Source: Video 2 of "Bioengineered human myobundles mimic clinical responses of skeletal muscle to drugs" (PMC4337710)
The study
The authors grow primary human myogenic cells, from muscle biopsies or a commercial source, in a fibrin/Matrigel gel cast in moulds and anchored to small laser-cut porous nylon frames (about 9.2 × 9.5 mm outside). The resulting tissues, called myobundles, are taken out of the moulds on their frames and cultured free-floating in low-serum medium. The authors then examine their structure, function and responses to drugs.

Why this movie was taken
It is part of the basic functional testing. A pair of myobundles attached to one frame is filmed under 1 Hz electrical stimulation. It is a single colour view with no fluorescent marker described, between black side bars, after an opening title card. It plays in real time, 17 s in total; field of view 25 × 25 mm. No clock or scale bar is visible in the frames supplied. Donor, culture age and the positions of the stimulating electrodes are not stated for this movie.

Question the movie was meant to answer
What, if anything, do the myobundles and the frame holding them do during 1 Hz electrical stimulation?

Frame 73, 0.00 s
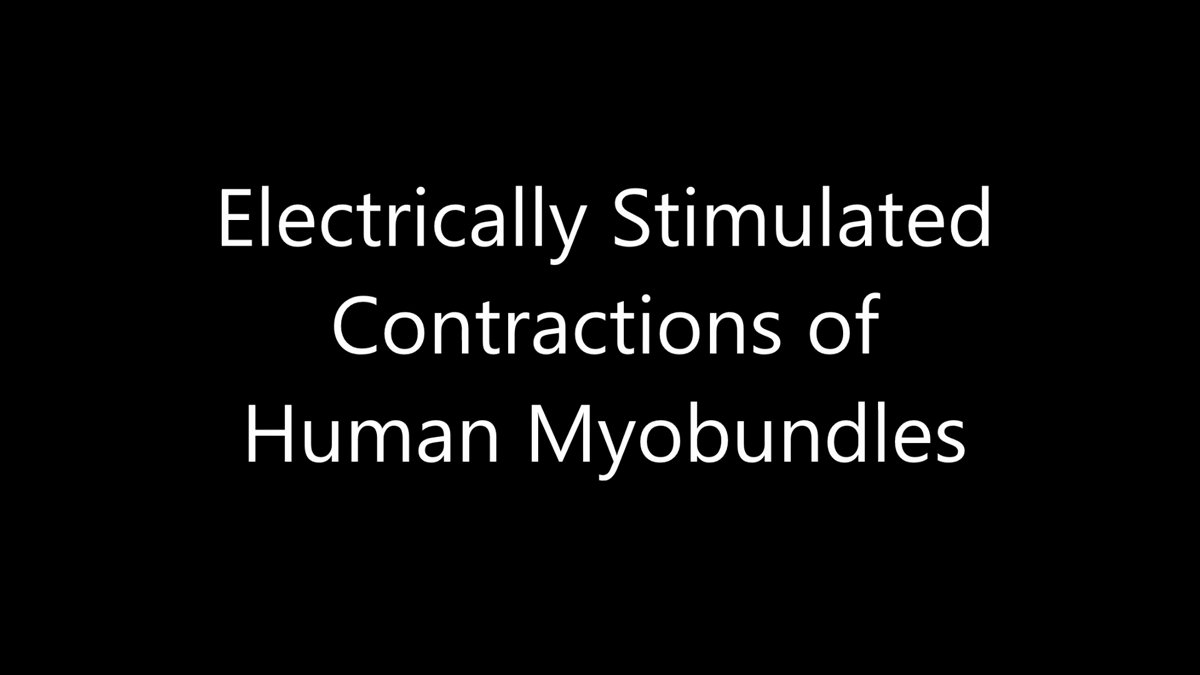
The system is a pair of human myobundles: primary myogenic cells, embedded in fibrin and Matrigel, whose two ends are anchored to a porous nylon frame. In cultures of this kind, myoblasts align along the axis of passive tension, fuse into multinucleated myotubes and, in low-serum medium, assemble sarcomeres. With no motor nerve to drive them, an external field pulse has to stand in for the neuron. In competent muscle, the pulse depolarises the sarcolemma, the voltage sensor in the membrane opens ryanodine receptors, calcium leaves the sarcoplasmic reticulum, and myosin pulls on actin until SERCA pumps the calcium back.

At 1 Hz, a twitch lasting a few hundred milliseconds should end before the next pulse, so a working tissue would probably shorten and relax once per second rather than fuse into tetanus. Because the bundles float free with their frame, their force would load the nylon, and the frame could bend or move if it yields. The test is therefore whether excitation, contraction and force transmission work together at tissue scale.

The tissue's present state is unknown: this frame is only a title card, which announces stimulated contractions but shows no myobundle, so neither resting tension nor a response can be judged yet.

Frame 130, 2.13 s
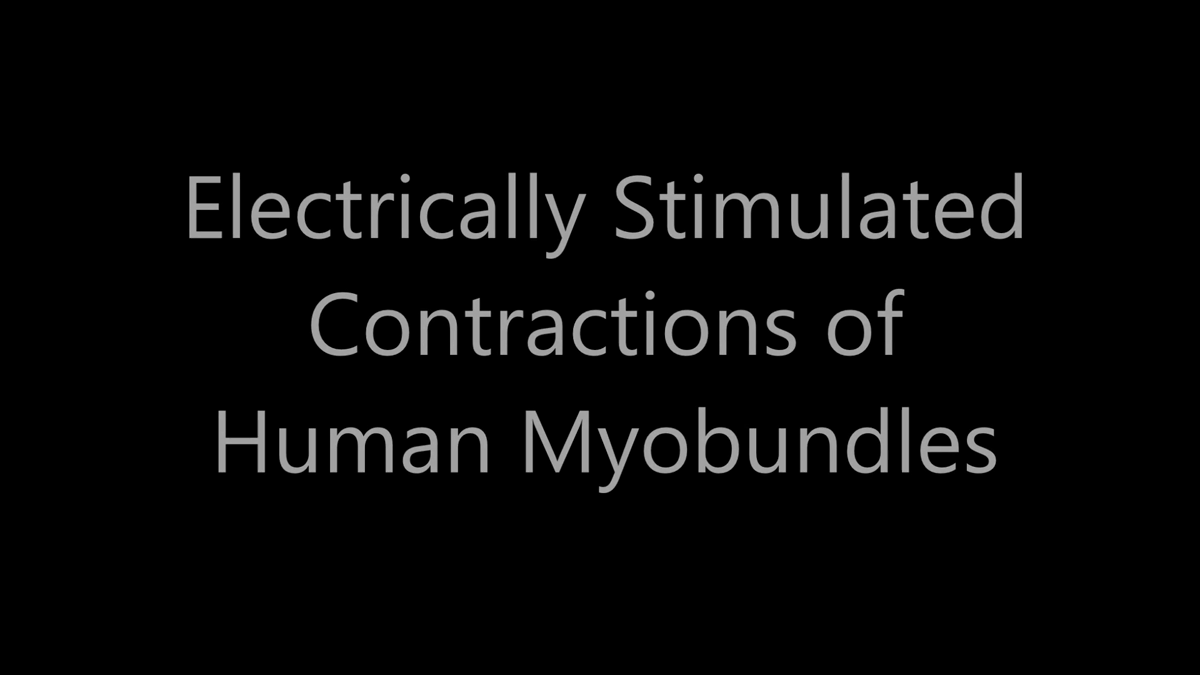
The myobundles have still not been shown: these two seconds hold only the title card, now fading out, so nothing can yet be said about twitching, resting tension or movement of the frame. The interval also does not count as a quiet baseline, because the absence of motion here comes from the absence of tissue, not from unresponsive muscle.

When the bundles appear, stimulation may already be running, so their first visible posture could belong to any phase of a twitch. Resting length will have to be judged from the position to which the tissue repeatedly returns. A response driven by the pulses should recur about once per second and pull along the bundle axis between its anchors. Spontaneous myotube activity need not look irregular or local: in another film of this study, unpaced human myobundles move rhythmically across a whole field, roughly twice per second. Matching the pulse rate is therefore a better sign of pacing than rhythm alone. Drift of a floating frame would move everything together without shortening the tissue.

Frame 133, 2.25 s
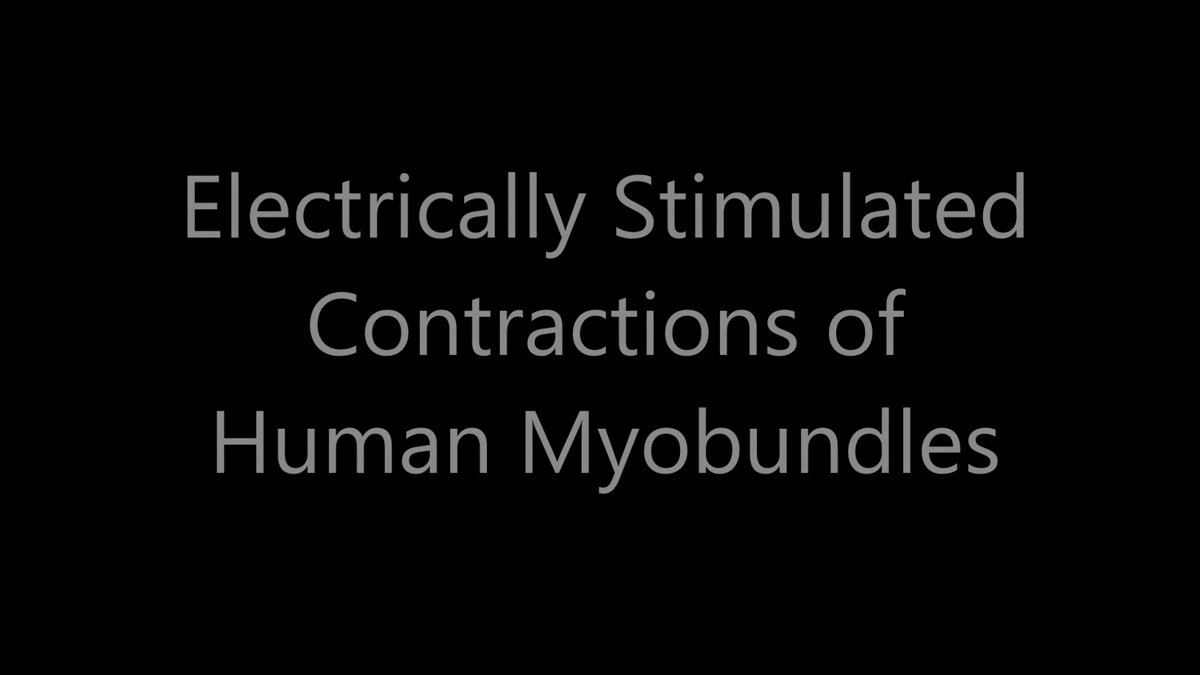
The myobundles are still out of view, because the title card is only fading further, so this interval of about a tenth of a second adds no evidence about excitation, shortening or bending of the frame. Whether the muscle is resting, twitching or not yet being paced remains unknown.

The interval does show how finely a twitch could be followed once the tissue appears. The movie samples about every 40 ms, and engineered human muscle in other work typically takes on the order of a hundred milliseconds or more to reach peak twitch force, then longer to relax as SERCA clears calcium. A twitch here would therefore probably span several frames, enough to separate a faster shortening from a slower relaxation, though not to resolve the millisecond delay between the membrane action potential and calcium release.

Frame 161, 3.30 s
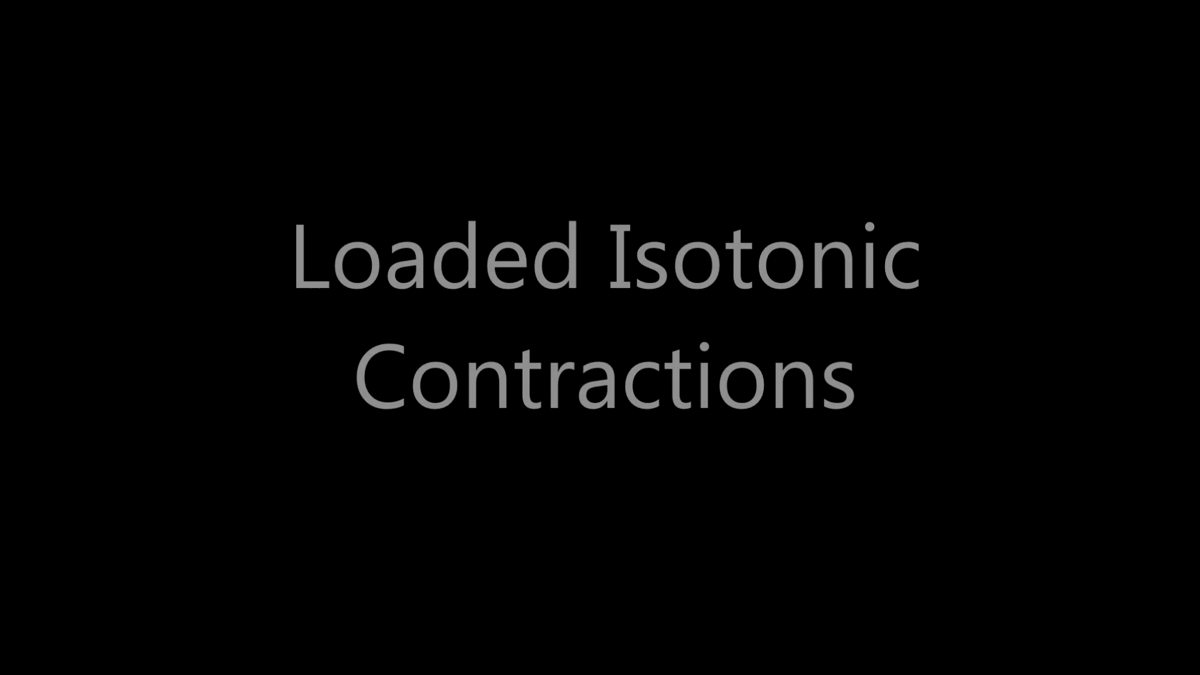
The myobundles remain out of view, so their response is still untested. A second title card, "Loaded Isotonic Contractions", tells us only how the authors classify the coming contractions: the muscle should shorten while working against a load, rather than develop force at fixed length. That label is their claim, not yet evidence of movement.

The load is probably the nylon frame, plus some drag from the medium. If so, cross-bridges would have to generate enough force to bend or pull in the frame before the bundle as a whole could shorten, and the frame's elastic recoil would help re-lengthen the tissue as calcium is cleared. Strictly, isotonic means constant force. A bending frame resists more the further it is bent, so such a twitch would be closer to auxotonic, with force and shortening rising together. Frame deflection could then serve as a rough, uncalibrated readout of force.

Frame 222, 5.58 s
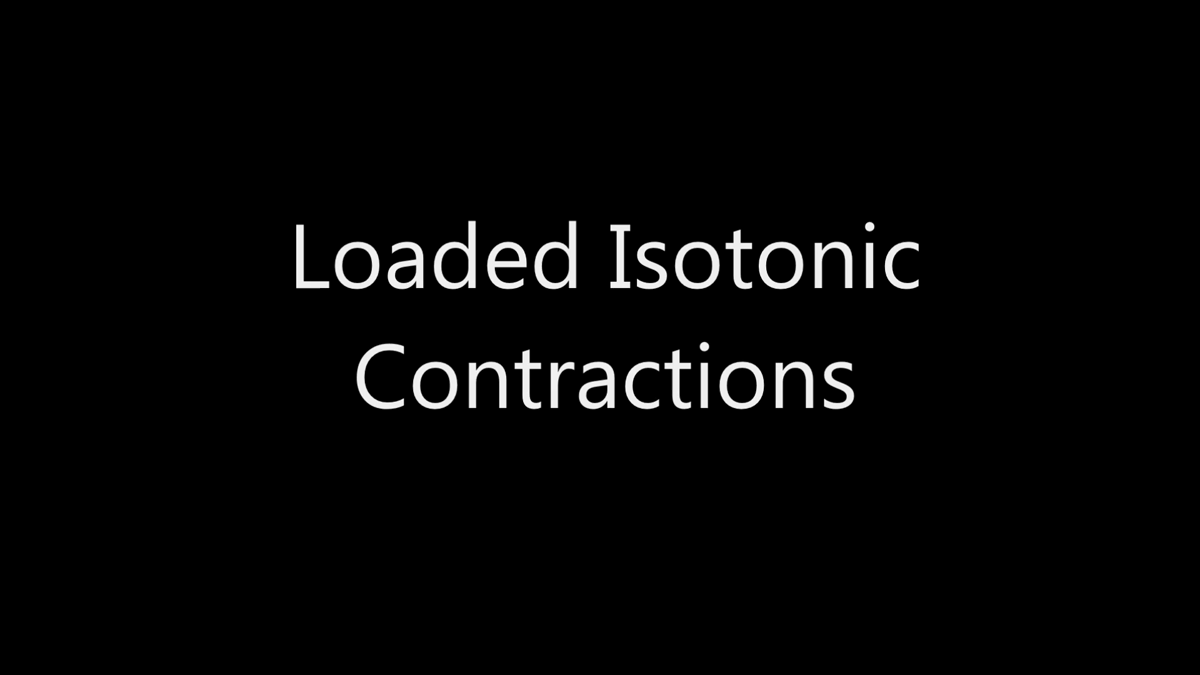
The myobundles are still out of view: the same title card fills this interval and is only starting to fade at its end, so more than five seconds into the movie there is no evidence for or against excitation, shortening or loading of the frame.

One prediction can be added before the tissue appears. Mature skeletal muscle fibres, unlike cardiomyocytes, are not electrically coupled to their neighbours, so a contraction should not spread from one myotube to the next. If the two bundles shorten together, the likely reason is that the field pulse depolarises many myotubes in both of them at once. Because they share one frame, though, a strong bundle could also drag a weak one passively. Matched movement alone would therefore not prove that both are active, whereas a frame that skews toward one side would suggest unequal force.

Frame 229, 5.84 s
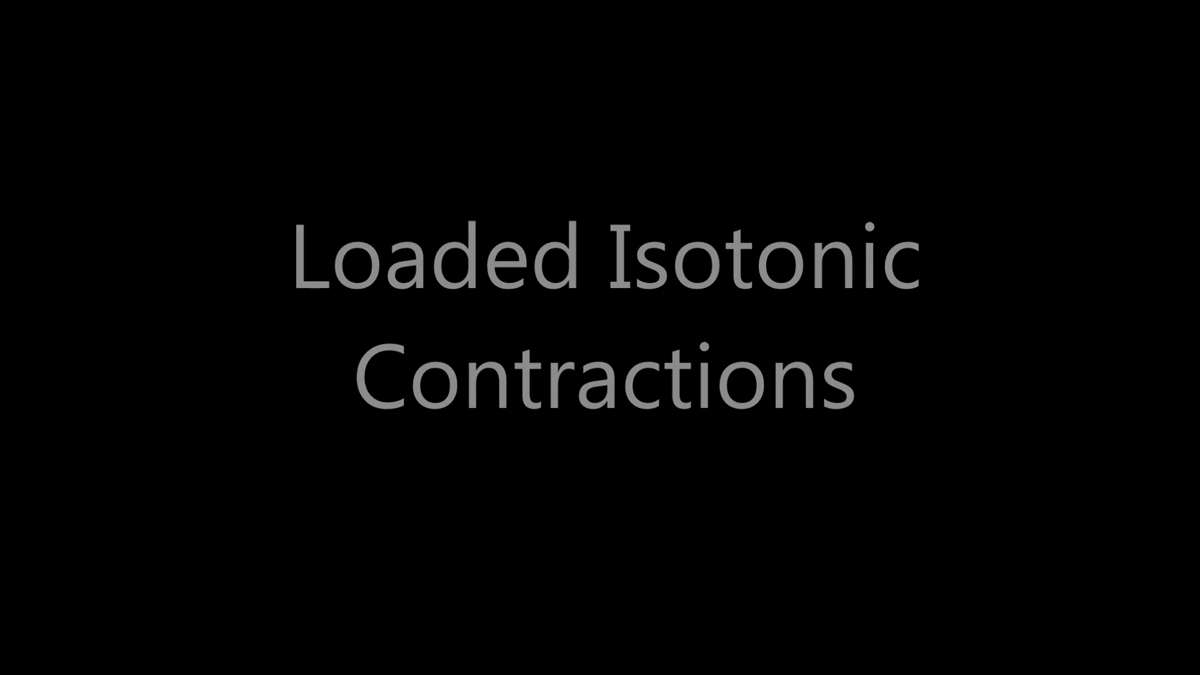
The myobundles are still hidden behind the fading second title card, so this quarter of a second, about as long as a single twitch might last, adds no evidence of excitation, shortening or frame bending.

When the tissue appears, the frame's shape between twitches will matter as much as its movement. Cells in fibrin gels generally compact the matrix and build passive tension, so side bars that stay bowed inward at rest would probably reflect that standing tension, though they could also have been cut or mounted that way. Only an added deflection that comes and goes with each pulse would report active cross-bridge force. If the view fades in, early brightening of the bundles should not be read as a response.

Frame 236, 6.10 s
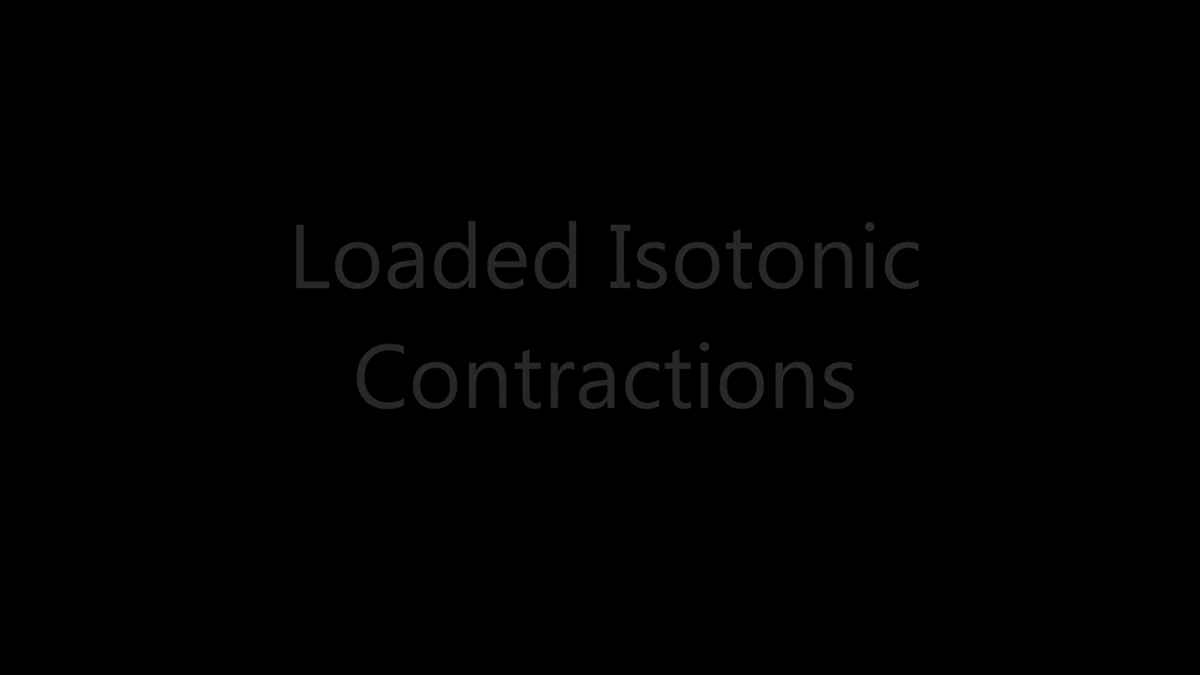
The myobundles still cannot be seen: the second title card has almost faded out with no tissue behind it, so this quarter second neither supports nor weakens the case for excitation, shortening or frame bending.

The time left does set what the muscle can show. About 11 s remain, so if pacing runs throughout and no further cards intervene, each bundle should receive about ten pulses. That is enough to test whether every pulse produces a twitch and whether the tissue returns to the same length before the next one. A resting length that creeps shorter would suggest incomplete relaxation, perhaps from slow calcium clearance by SERCA, although slipping anchors or frame drift would need to be excluded. Ten twitches at 1 Hz would probably be too few to tire competent muscle, so steady amplitude would say little about endurance.

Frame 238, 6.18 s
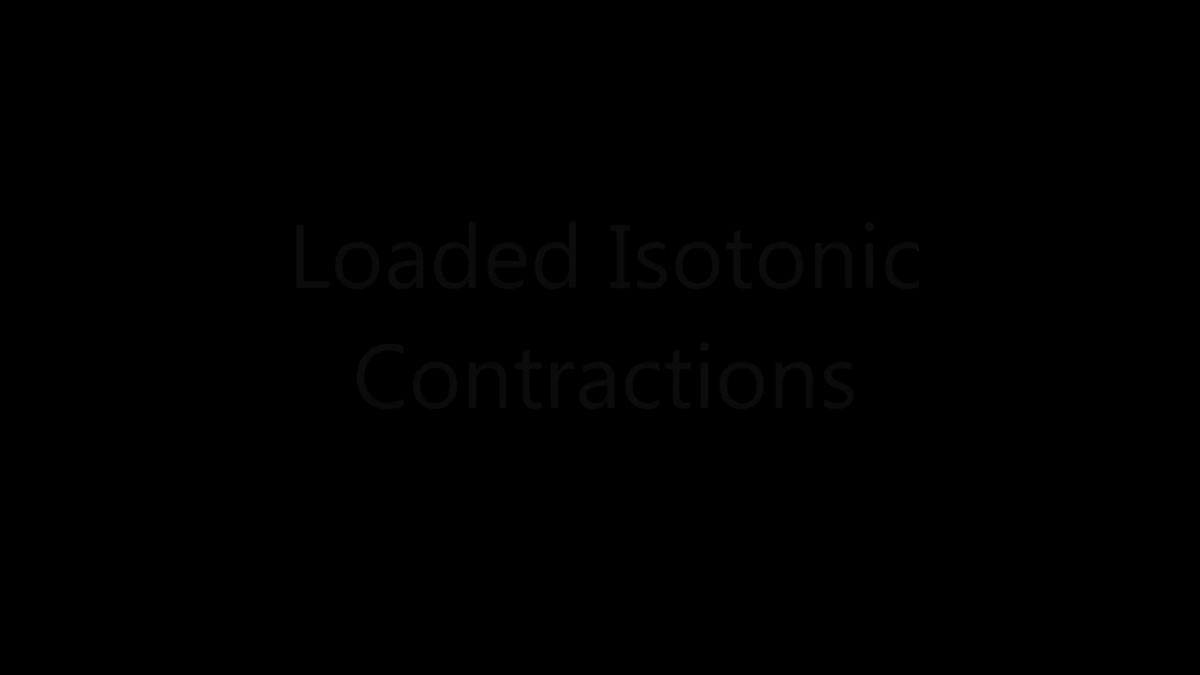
The myobundles are still out of view: the last trace of the second title card fades over these 80 ms and, even brightened, the frames show no tissue or nylon behind it. Excitation, shortening and frame bending therefore remain untested, and this near-black interval cannot serve as a resting baseline.

Once the tissue appears, the order of movement could help identify the source of force. If the myotubes drive the motion, the two anchored ends should approach each other while the bundles stay taut, then separate as the muscle relaxes. If something else pushed the frame inward, a passive bundle would probably slacken or buckle instead. That comparison would show whether the tissue is pulling on its load or merely being carried by it.

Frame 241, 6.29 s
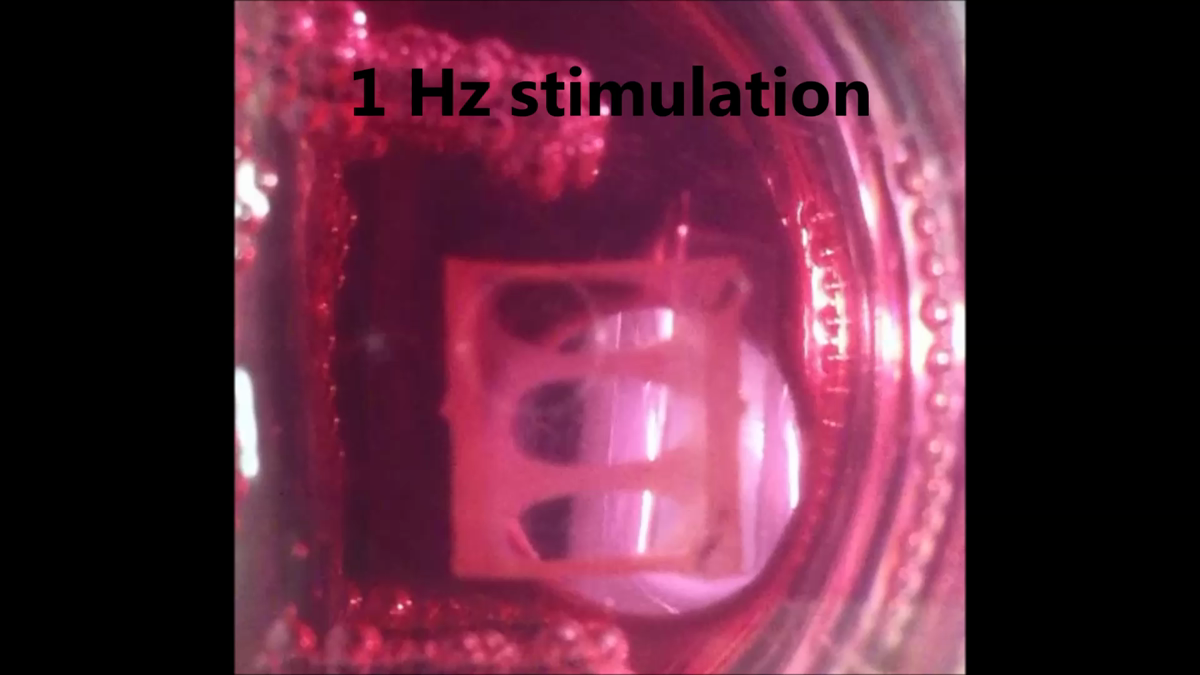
The two myobundles come into view as parallel straps crossing the frame between opposite anchoring sides, so force-generating tissue spans the whole gap. Each flares where it joins the nylon and narrows toward the middle. This shape is typical of cell-laden gels, in which cells pull fibrin and Matrigel inward while the anchors hold the ends wide, and the mould's shape may add to it. The bundles look straight rather than slack, which is consistent with passive tension, though one still view cannot measure it.

If the myotubes shorten, they should draw the anchored sides together and load the two sides parallel to the bundles in compression, so those sides would have to bow or buckle. All four sides look nearly straight here, which suggests little frame deflection at this instant.

The caption says 1 Hz stimulation, but a single view cannot show whether this is rest or part of a twitch, so contraction remains untested.

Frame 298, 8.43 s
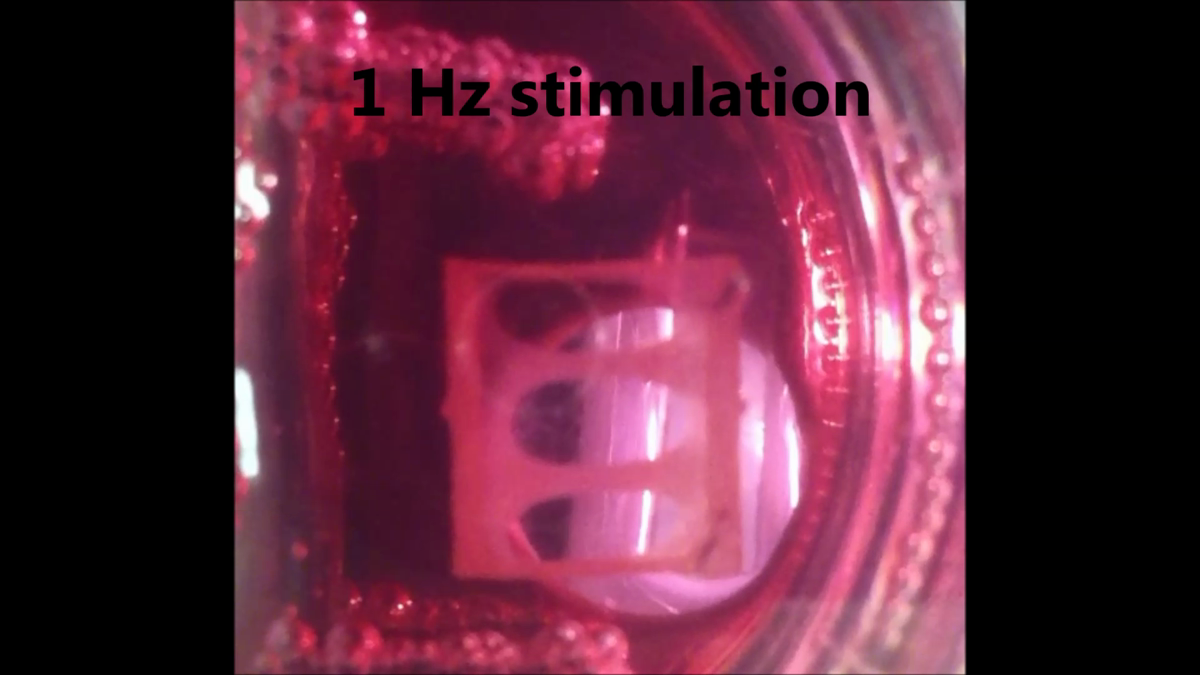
The myobundles contract and relax twice, and each time they move their load. The pulls peak at 6.59 and 7.75 s, when one anchored side of the frame is drawn inward along the bundle axis while the opposite side stays in place. The straps stay straight rather than buckling, as expected if the myotubes are pulling. The 6.29 s view matches the returns, so it was rest.

The pulls are about 1.0 s apart in played time (the time labels run about 12% long), consistent with one twitch per pulse. Each reaches its peak within about 0.1 s, falls by half within the next 0.12–0.17 s and is nearly gone by about 0.33 s, probably as SERCA clears calcium and the bent nylon recoils.

The moving side travels roughly 0.6 mm at its lower end and 0.35 mm at its upper end. The lower bundle may pull harder, but uneven stiffness or restraint of the frame could also cause this skew. The inner lower corner of this side hardly shifts, and the bars parallel to the bundles do not visibly bow in the plane of view. The thin frame therefore probably folds or tips out of that plane, so this travel is not a direct measure of bundle shortening.

